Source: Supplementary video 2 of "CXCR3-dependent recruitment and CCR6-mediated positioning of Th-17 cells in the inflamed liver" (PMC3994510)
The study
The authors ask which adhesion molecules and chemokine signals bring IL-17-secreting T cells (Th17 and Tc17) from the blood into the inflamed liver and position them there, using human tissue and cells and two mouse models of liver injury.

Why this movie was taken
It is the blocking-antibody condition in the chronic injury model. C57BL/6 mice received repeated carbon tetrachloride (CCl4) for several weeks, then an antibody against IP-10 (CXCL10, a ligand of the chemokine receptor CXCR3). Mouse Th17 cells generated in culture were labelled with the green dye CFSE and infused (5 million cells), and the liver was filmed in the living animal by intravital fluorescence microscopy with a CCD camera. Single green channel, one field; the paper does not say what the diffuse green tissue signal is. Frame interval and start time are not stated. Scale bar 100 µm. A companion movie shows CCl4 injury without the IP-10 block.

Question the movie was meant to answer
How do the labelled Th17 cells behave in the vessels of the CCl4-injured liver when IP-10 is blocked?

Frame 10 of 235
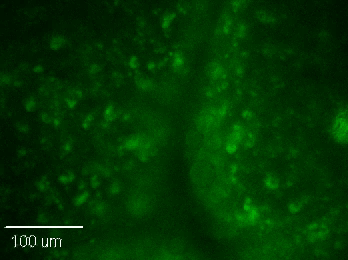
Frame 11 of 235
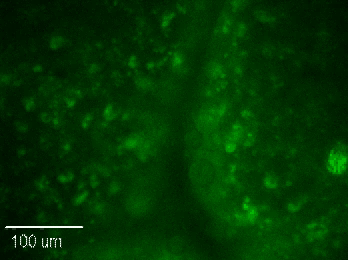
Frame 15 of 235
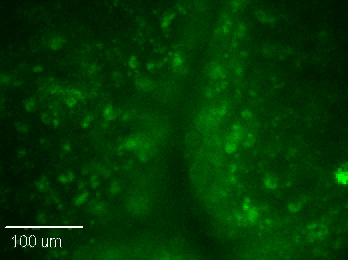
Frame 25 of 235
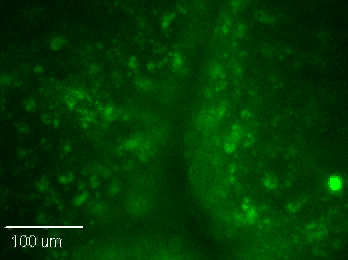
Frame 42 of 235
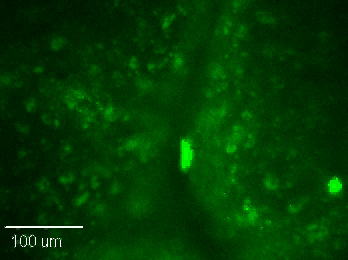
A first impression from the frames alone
Three held cells share a brake, short slip, then hold sequence. Seen: the first cell goes from about 40 µm per frame to almost none at frames 12-13, slips and creeps, and is held from about frame 28. The second drops from a roughly 30 µm streak to a compact spot at about frames 86-87, creeps about 10 µm, then holds. The third brakes between frames 123 and 124, pauses about six frames, slips 7-9 µm by frame 134, then holds. Known from other systems: chemokine-triggered integrin activation can turn contact into firm arrest. Inference: adhesion could be maturing through signals other than IP-10, or blood could be pushing a deformable cell into a narrowing until it jams. A pause before the slip suggests a first weak bond or constriction that gives way before a stronger one. The repeat in all three clear holds makes the two-step pattern worth testing.

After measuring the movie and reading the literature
Some arriving T cells slip before final hold
In injured mouse liver, three infused Th17 cells filmed under an IP-10 block moved on after braking before they held still, but so did 4 of 11 clear arrivals in the other movies, so this looks like ordinary stopping in narrow vessels and its cause was not tested.

The tests that would name the cause cannot be run here: there is no vessel label, inert particle, adhesion block or frame interval. What follows is movement only.

Three labelled Th17 cells come to rest at the right of this field, in a CCl4-injured liver with IP-10 blocked. The first reader saw each brake, slip and hold. I tracked them against nearby tissue, because the liver drifts about 3.5 pixels and held cells shake with it about every 3.7 frames.

All three move on after braking, but not alike. Cell 3 is the clear case: it stays about 11 µm from its final place for seven frames, then slips about 9 µm in four frames and stays. The slip survives with cell 1 as reference, though its brightness falls at that moment, so focus may contribute. Cell 2 moves about 6 µm more in small steps; against cell 1 this is smooth. Cell 1 creeps about 23 µm over 16 frames, is partly cut by the image edge, and its pause depends on the reference.

In the other movies, 4 of 11 clear arrivals pause and then move at least 4 µm, all without the block. Seven show no such pause, though some still creep. Without my hand exclusions the count is 9 of 20. Two of the four examples are weak: one drifts during its pause and then blurs, the other changes size and focus. Reducing this movie to the coarser CCl4 pixel size still finds its pauses under the default rule, so pixel size alone does not explain the cells without one. Three of three against four of eleven does not establish an effect of the block; the longest pause, 11 frames, is in an unblocked movie.

The most likely account is ordinary stopping in a narrow vessel: a weak attachment or partial wedge gives way and flow carries the cell to a firmer hold. That cause is inferred, and adhesion and wedging remain equally possible.

The paper reports brief tethering then arrest in flow chambers. Its living-liver figure plots adherent counts, its flow figure plots totals, and its methods score only cells stationary for over 30 seconds. A methods paper says brief tethering before firm adhesion is usual in liver sinusoids, and other work describes both trapping and adhesion there. What is left as new is only the measured pause and slip lengths of a few cells.

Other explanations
1. Adhesion maturing without IP-10 (about 0.4 as main cause). For: cultured Th17 cells tether then arrest. Against: no adhesion test in vivo; residual CXCL10 not excluded; the sequence also occurs where IP-10 was not blocked.
2. Mechanical wedging of a deformable cell (about 0.4). For: irregular creep of cell 1; cell 2 enters as a thin curved streak and rounds. Against: carcinoma cells trapped in liver stopped abruptly without advancing; the streak may be motion blur; no lumen outline.
Rivals 1 and 2 divide the ordinary account and may act together.
3. IP-10 block makes the pause-slip more frequent or longer (about 0.05). For: 3 of 3 against 4 of 11. Against: the count is tiny, one-sided Fisher p by hand about 0.10 (about 0.12 for 9 of 20 without exclusion), cells within one animal are not independent, blocked ConA is 0 of 1, and the longest pause (11 frames, ConA f231) is unblocked.
4. Artefact only: drift, breathing, edge, focus (about 0.1 overall). Against: slips survive tissue and cell references. For: edge truncation in cell 1, focus change in cell 3 and in CCl4 f27 and ConA f89.

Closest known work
Nearest: PMC4155837 (passages read), a flow-assay paper from the liver adhesion field. It states that in vivo studies confirm minimal rolling with only a brief tethering step before firm adhesion in hepatic sinusoids. Same: brief capture then hold. Differs: no Th17 tracks in vivo, no IP-10 block.
PMC3994510 (source, passages read): tether then arrest of human Th17 in a flow chamber; mouse in vivo counts only.
PMC2364062 (passages read): intravital liver; carcinoma cells trapped by size, lymphoma cells held by P-selectin. Same organ and both mechanisms; no pause-slip-hold tracks.
PMC4460118 (passages read): CXCR3 ligands and CD4 T cells in ConA liver; says rolling is greatly attenuated and that narrow lumen and slow flow suffice for prolonged contact. No stopping tracks in the passages read.
Left as new: only the measured pause and slip lengths of a few Th17 cells in vivo.

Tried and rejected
Breath-locked ratcheting: the 3.7-frame steps are shared by tissue and held cells. Drift alone: rejected. Right-lower drift patch: failed once cells arrived. First link lists: noise and restarted tracks, replaced. CCl4 f61 plateau: restart or merge at a site held since f36. Hand exclusion is subjective; without it 9 of 20 pass, so the claim that most elsewhere lack a pause drops from 7 of 11 to 11 of 20. Rule sensitivity: cell 3 and CCl4 f24 pass all five rules; ConA f231 fails the 6 µm rule; CCl4 f27 and ConA f89 fail the 4-frame rule and f27 also the 1.0 µm rule; cell 1 and cell 2 depend on the reference. Binned cell 2 also fails the 6 µm rule. My first report said f231 survives nearly all and cell 1 fails the strict test; both were too simple. Literature searches gave no exact match in the openings read, a weak negative.

